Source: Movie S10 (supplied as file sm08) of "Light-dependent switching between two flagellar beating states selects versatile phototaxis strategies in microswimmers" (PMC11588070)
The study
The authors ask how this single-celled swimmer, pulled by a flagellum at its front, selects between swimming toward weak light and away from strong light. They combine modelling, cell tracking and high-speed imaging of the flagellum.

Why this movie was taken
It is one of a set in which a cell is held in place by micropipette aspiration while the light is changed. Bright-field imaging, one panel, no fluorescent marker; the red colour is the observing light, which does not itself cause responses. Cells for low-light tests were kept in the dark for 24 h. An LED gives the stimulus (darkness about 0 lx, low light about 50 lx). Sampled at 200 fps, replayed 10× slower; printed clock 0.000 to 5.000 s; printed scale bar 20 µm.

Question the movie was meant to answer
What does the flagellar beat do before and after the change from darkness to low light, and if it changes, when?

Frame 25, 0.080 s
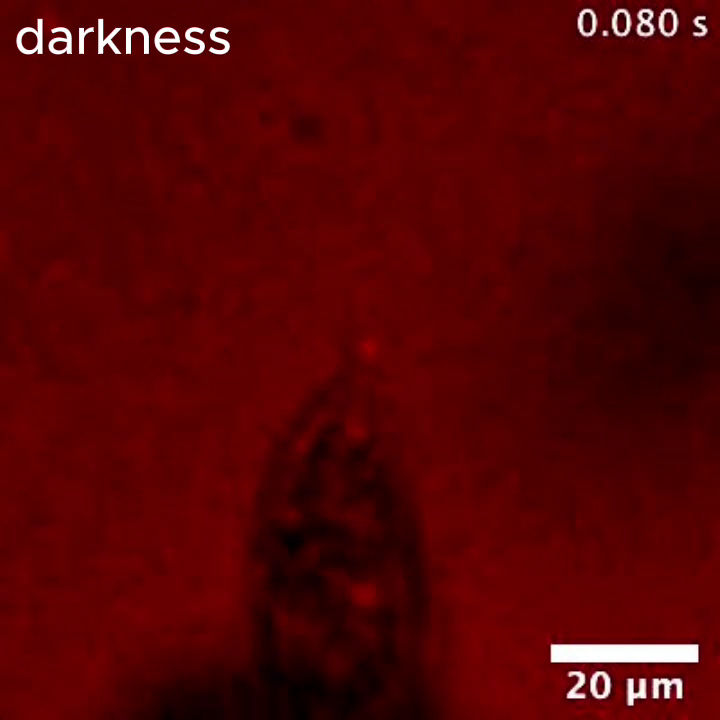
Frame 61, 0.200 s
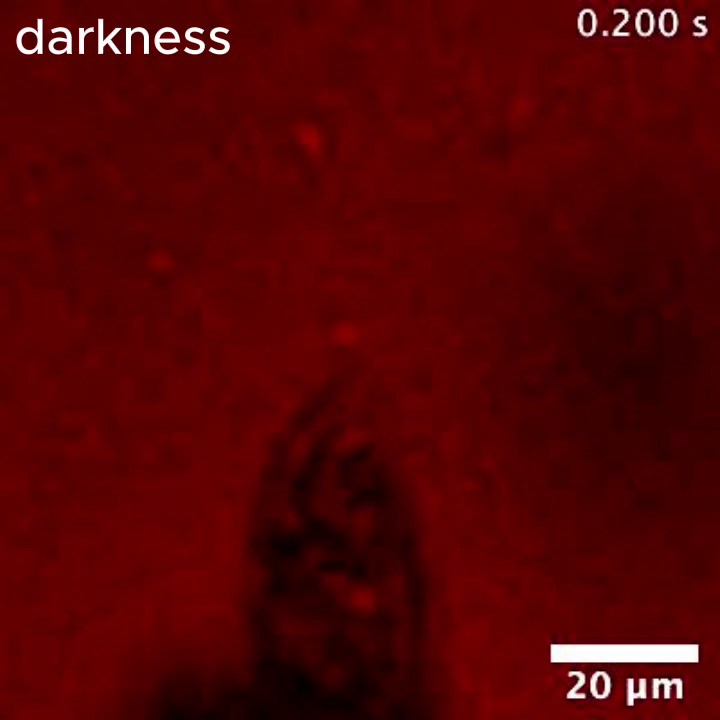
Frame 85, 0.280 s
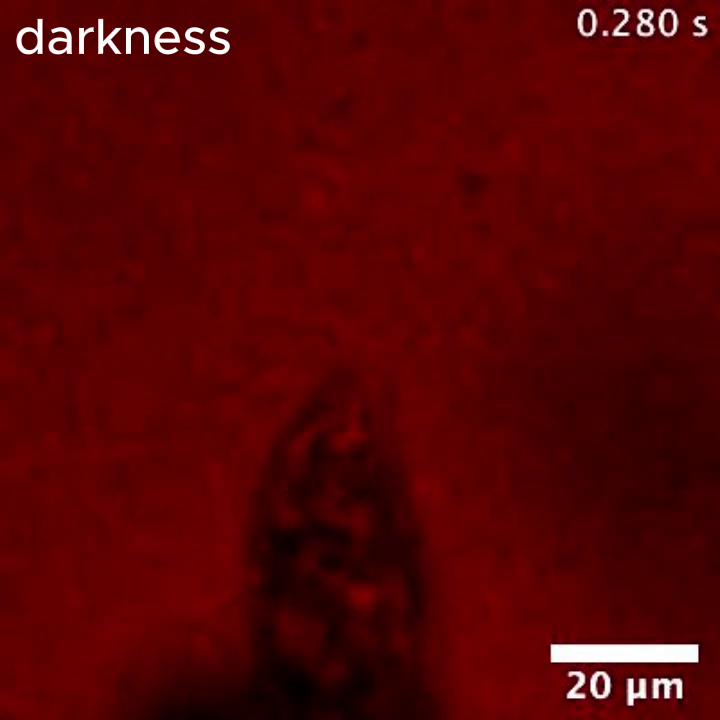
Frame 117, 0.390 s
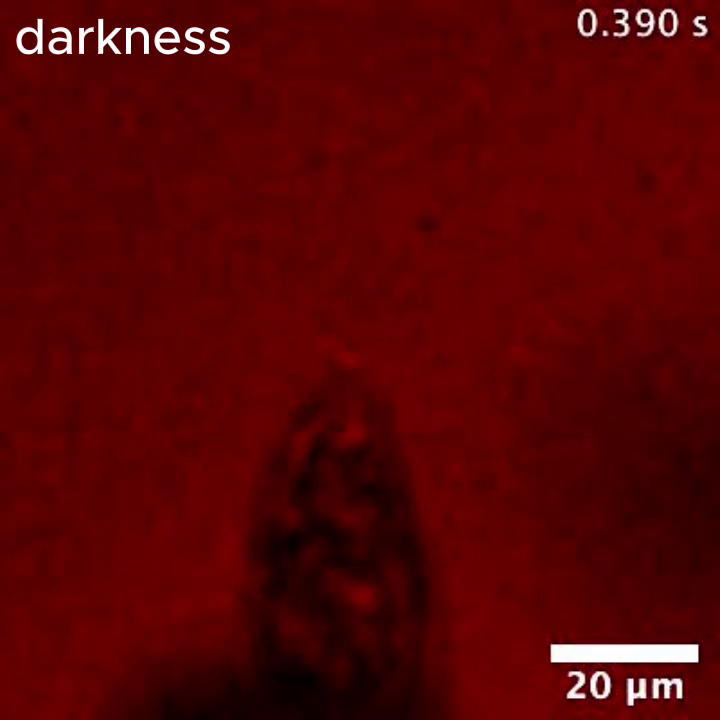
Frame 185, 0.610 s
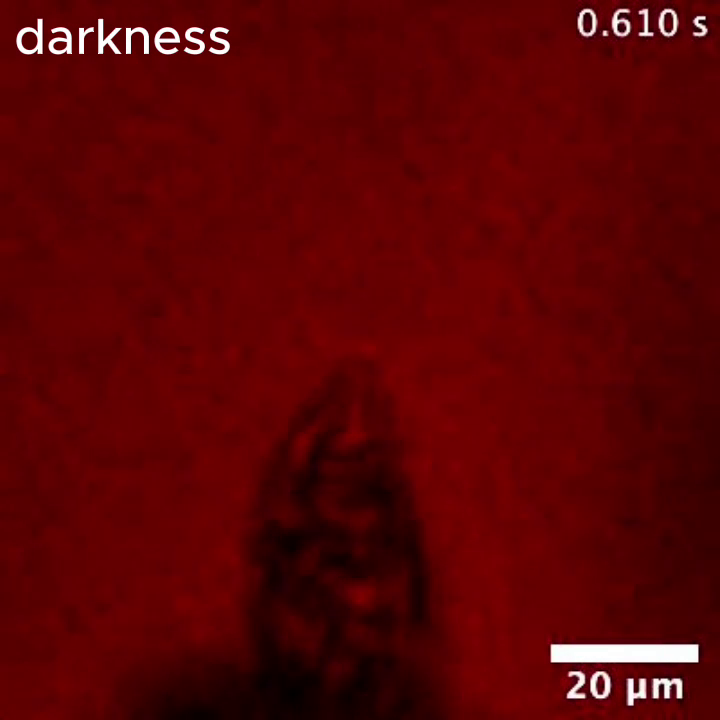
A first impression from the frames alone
The place where the flagellum crosses focus shifts to the loop side at the switch and stays there to about 4.7 s, so the low form may last far beyond the traces. Seen: in darkness (0.080, 0.200, 0.390, 0.570 s) the bright spot lies on the cell axis or slightly to the side away from the later loop. At 0.860 and 0.930 s a glint lies several micrometres to the loop side. Later spots, arcs or streaks at 1.270, 2.280, 3.330, 3.960, 4.140, 4.590 and 4.710 s also lie on or toward that side. Inference: the crossing point gives a trace-free marker of beat form. It independently supports a change near 0.86 s and suggests that the two-sided form persists about 3 s after tracing stops, which the notes left open.

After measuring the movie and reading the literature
Swimming beat persists after the light comes on
In one held Euglena cell, the bright spot of the beating flagellum sits on one side of the cell tip almost throughout the low-light period, and the same two-sided swimming beat probably lasts to the end of the movie, which the authors' own beat-angle plot already shows; but the spot was also on that side for part of the dark period, so it is not a clean marker.

What could not be shown comes first. There is one cell and one light step; no second dark-to-low-light movie exists here, and the reverse-step movie was uninformative. The onset of the LED cannot be seen, so the cause of the change is untested. Absence of the two-sided beat from early darkness is not established: one short dark window was nominally positive.

Euglena is pulled by one flagellum that beats out of plane, so a single focal plane catches only part of it. Here that part is a bright spot beside the cell tip. It returns every three to four kept frames, and tip flicker peaks at 24-28 Hz in seven of eight windows. Drifting particles and cell movement do not explain it.

The first reader said the spot is central or on the other side in darkness, moves to the loop side at 0.86 s and stays. The staying is right: it is on the loop side in 112 of 124 frames after 1.57 s, and in 22 of 23 time blocks after 0.86 s. The dark part is wrong: 20 of 41 dark frames and three of five dark blocks already lie there. The spot wandered to the loop side, came back to the axis at 0.72-0.86 s, and moved about 6.6 µm to the loop side again. The proposed flicker map also leans left in darkness. The spot's side is a loose companion of beat form, not a marker of it.

Does the two-sided form persist? Folding untraced frames on the beat cycle shows a left loop and a right-flank arm by eye in four of four late windows, two overlapping. A lenient null supported the right flank in six of seven windows. A stricter, conservative null supported either side in only four of seven. So persistence is probable from the pixels, not proven in every half second. Traces place the change at 0.80-0.92 s, before the label.

The source settles most of it. Fig. 6C(iii) plots a turning bump that ends just before the light step and then a flat swimming angle for five seconds; matching it to this recording is inferred. The text says the flagellum stays in the swimming state when the LED is turned on, and Fig. S11a shows stable swimming at 50 lx and stochastic switching in darkness. The movie's opening turn is thus best read as a brief excursion, not the standing dark form.

A rise in beat frequency after light onset was tested and not shown (p=0.19). I score this low: a probably correct inference from an imperfect marker, about something the paper plots.

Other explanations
1. Late glints are drifting particles: about 2%. They recur at the beat rate in place; moving chains were removed.
2. Cell or focus drift moved the glint: about 5%. Lateral drift is under 2 px against 25-49 px; slow z drift was not measured but would not jump near 0.86 s.
3. The glint side is a clean marker of beat form: about 10%. Against: 20 of 41 dark frames already on the loop side. The authors' plot, if aligned, has a swimming-like angle at movie 0-0.3 s, when the glint moved from on-axis to the loop side.
4. The low light caused the return: about 5%. Traces and glint change at 0.80-0.92 s, before the label; a label error of 0.1-0.2 s cannot be excluded.
5. The beat keeps the glint side but changes form later without showing it: about 10%. The fold is non-significant in some windows, but Fig. 6C(iii) is flat there.

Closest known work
PMC11588070 (source, opened): same beat states, same step, same sustained swimming beat, from manual traces. What is left as new is only a trace-free way of seeing it, and that is imperfect. PMC8075587 (opened at passages): the Euglena 'spinning lasso' is non-planar and looks like a looping curve in 2D, which explains partial focus; no light switching studied. PMC8075576 and PMC8319204 (abstracts only): commentary on that work; multifocal 3D tracking of filaments. Tsang 2018 Nature Physics (cited in the SI, not found in the search, not opened): earlier beat switching.

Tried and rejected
Standard-deviation maps: dominated by the passing shadow and blue traces. Flicker maps with left-right asymmetry, the first reader's proposed test: left-leaning in darkness too. sm09 flicker: uninformative. Random-frequency null: too lenient, so replaced by a stricter one that lowered the counts. Equal-length dark against late windows: 33 frames have no power and one dark window was nominally positive. Rising beat frequency: p=0.19, dropped.

